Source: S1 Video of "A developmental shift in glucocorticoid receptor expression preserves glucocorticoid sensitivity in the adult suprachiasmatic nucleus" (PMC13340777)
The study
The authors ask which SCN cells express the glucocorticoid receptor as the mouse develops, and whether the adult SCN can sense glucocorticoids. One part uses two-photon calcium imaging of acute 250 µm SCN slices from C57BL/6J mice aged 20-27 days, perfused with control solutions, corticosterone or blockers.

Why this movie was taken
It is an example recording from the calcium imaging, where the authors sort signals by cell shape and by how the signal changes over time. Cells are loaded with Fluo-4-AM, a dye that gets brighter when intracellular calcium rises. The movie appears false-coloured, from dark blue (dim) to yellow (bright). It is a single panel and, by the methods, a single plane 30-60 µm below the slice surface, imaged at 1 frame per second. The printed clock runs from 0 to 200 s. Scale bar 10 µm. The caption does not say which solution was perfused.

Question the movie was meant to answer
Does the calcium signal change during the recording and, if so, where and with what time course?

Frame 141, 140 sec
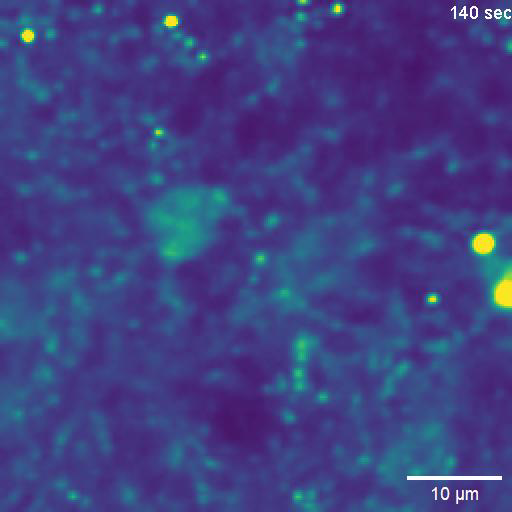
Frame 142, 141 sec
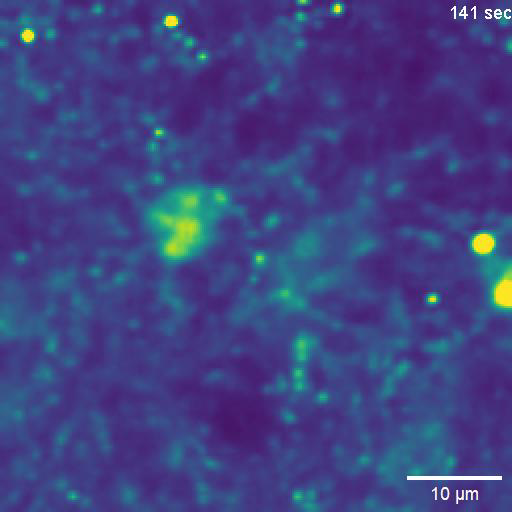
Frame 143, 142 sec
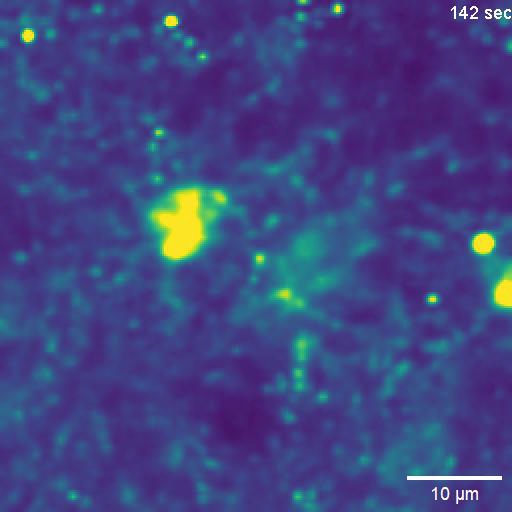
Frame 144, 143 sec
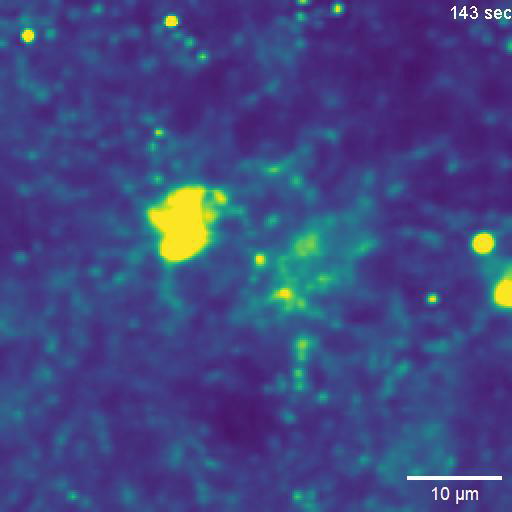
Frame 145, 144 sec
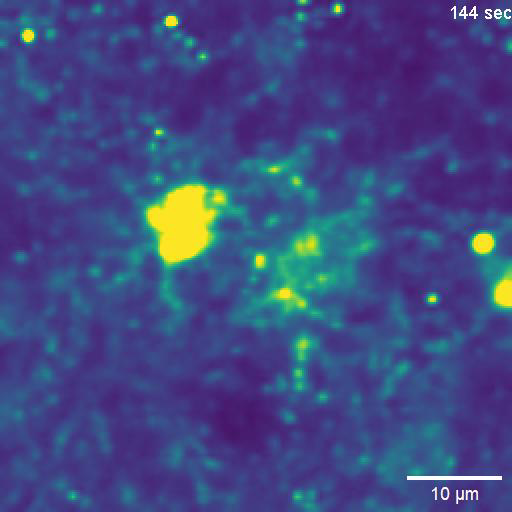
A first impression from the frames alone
A process running from the larger cell toward the neighbour rises before the soma and stays high after it falls. Seen: the corner spot brightens by about 135-138 s, before the soma jumps at 140-142. It dips, climbs again from about 158 while the soma falls, and is among the brightest small structures at 200 s. The branch is hard to see before about 138 s. It then appears as an almost continuous curve from the corner spot toward the isolated spot, and it is still clear at 200 s. The isolated spot instead follows the neighbour, peaking near 144 and 174-176. Inference: this may be a process with its own calcium source that bridges the two cells, with one end following its own course and the other end following the neighbour. It could be the physical link behind the paired onset, or a neurite crossing both cells.

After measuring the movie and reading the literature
Calcium rises beside the cell body first
In one cell and one calcium event in a clock-centre slice, a spot and short branch beside the cell body lit up about two seconds before it and stayed bright as it faded, but no link to the neighbouring cell was shown.

This result rests on one cell and one large calcium event. Within it, two of the reader's three claims hold: a corner spot and thin branch beside the larger, presumed astrocyte brighten before its soma, and they stay bright as it fades. The third, a bridge to the neighbour, does not hold in this plane.

After converting colours back to intensity, the branch steps from -4 to +18 between 137 and 138 s and the corner is at +31. Compared with each region's own history, the branch is at z 10.7 and the corner 5.7 at 138 s, while five soma regions stay at 1.8 or below through 139 s and rise only at 140 s. The lead is about 2 s; the slower corner rise before 137 s begins from a dip and is not secure. Later the corner dips to 174 at 158 s and climbs to about 210, while the soma falls to about 155. The corner keeps 0.94 of its peak gain, soma sites 0.13-0.30, another process of the same cell 0.06. Static puncta do not brighten like this and shifting the image does not reproduce it. Spot and branch also blipped together at 75-76 s without the soma.

Several measurements go against a stronger claim. The bright near branch stops short: the blob and isolated spot beyond it follow the neighbour, and the gap lights at 142 s, after both cells. A structure at the left edge, about 27 um away, rises earlier, so the event did not start in this spot, and shared input or a wider wave could explain the paired onset. The soma does not fill as a clean wave from the corner, and its display is clipped for about 28 s. In the companion movie, outer sites are among the earliest, but the relation of distance to timing was not significant in 6 of 6 events, so I count no convincing repeat.

The paper shows this event in Fig 6c. The 60 s panel even shows the bright spot, unmarked, and the passages read give no compartment timing. A reviewer asked for process signals; the authors cited technical limits. Process-first activation by about 2 s is known from cortical astrocytes, and process events that fade before the soma from hippocampus. What remains new is one SCN example with a lasting process signal.

Seen: timing, persistence, separate far-end behaviour. Untested: that the branch belongs to this cell, that the cell is an astrocyte, that the calcium source is local, and any causal role. An overlying neurite is the main rival.

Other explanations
1. A neurite or another cell's process lying against the soma. For: thin look, late course opposite to the soma, Fluo-4-AM not astrocyte-specific, a second process of the same cell falls with the soma whereas this one does not. Against: spot and branch share the soma's 140-144 s surge, and the signal lasts over 60 s. About 28%.

2. A process bridging the two cells and carrying the paired onset. For: the branch points toward the neighbour and stops about 4 um short of the isolated spot. Against: near and far parts differ in late course; the gap lights at 142 s, after neighbour sites began at 140-141 s. About 5%; an out-of-plane link cannot be ruled out.

3. Focus or lateral drift, bead brightening, or scatter. For: slight motion (one patch up to 0.8 px), and background rises up to +29 during the clipped soma peak. Against: the lead comes before the soma is bright; puncta stay flat late; shift test negative. About 4%. Scatter may inflate branch values at 142-160 s.

4. Common input or a wave from the left-edge structure, which is earlier and jumps in the same frame as the branch. Nothing measured speaks against it; it is compatible with the main reading and weakens any claim that the event began in the spot.

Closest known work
Nearest, opened in passages: PMC11649242, cortical astrocytes in vivo: arborization rises precede soma (11.1 vs 13.2 s from stimulus), with spread to the soma above about 23% active arbor. Same: process first by about 2 s, then surge. Differs: region, stimulus, large sample.

PMC11089000 (passages): hippocampal astrocytes; distal-to-soma propagation over seconds, with some process events fading before the soma, like the 75 s blip. Differs: awake mice, arousal-gated.

PMC10278990 (passages): locomotion-evoked rises begin in distal processes, then reach the soma. Differs: cortex in vivo.

PMC4632942 (search result only): spontaneous, variable spot-like subcellular domains.

Left as new: one SCN example, with the spot staying high for about 55 s after its peak while the soma decays. Searches on SCN astrocyte processes and on connexin waves gave no direct match.

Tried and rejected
S2 as a repeat: hand-picked sites looked outer-first by several seconds in two events of one cell, but a test on all responsive sites was not significant in 6 of 6 events, so I no longer count it as a repeat. Some automatic S2 onsets near 144 and 232 s coincide with printed arrows appearing or vanishing and some peaks near 232 s in a check may have the same cause; not used.

Drift in six patches and a displacement test do not explain spot or branch. No duplicated frames; frame-difference lag-1 correlation -0.35, no sign of strong smoothing.

Fast local rises before 138 s: 32 peak detections, most in right-hand processes, one transient near (300,345-370), and the corner itself at 136-137 s; local events are common here. Threshold onset depends on amplitude, so the lead rests on soma ROIs being within noise at 138-139 s. The wide early threshold site at (126,188) was a slow shift of baseline, not a step.

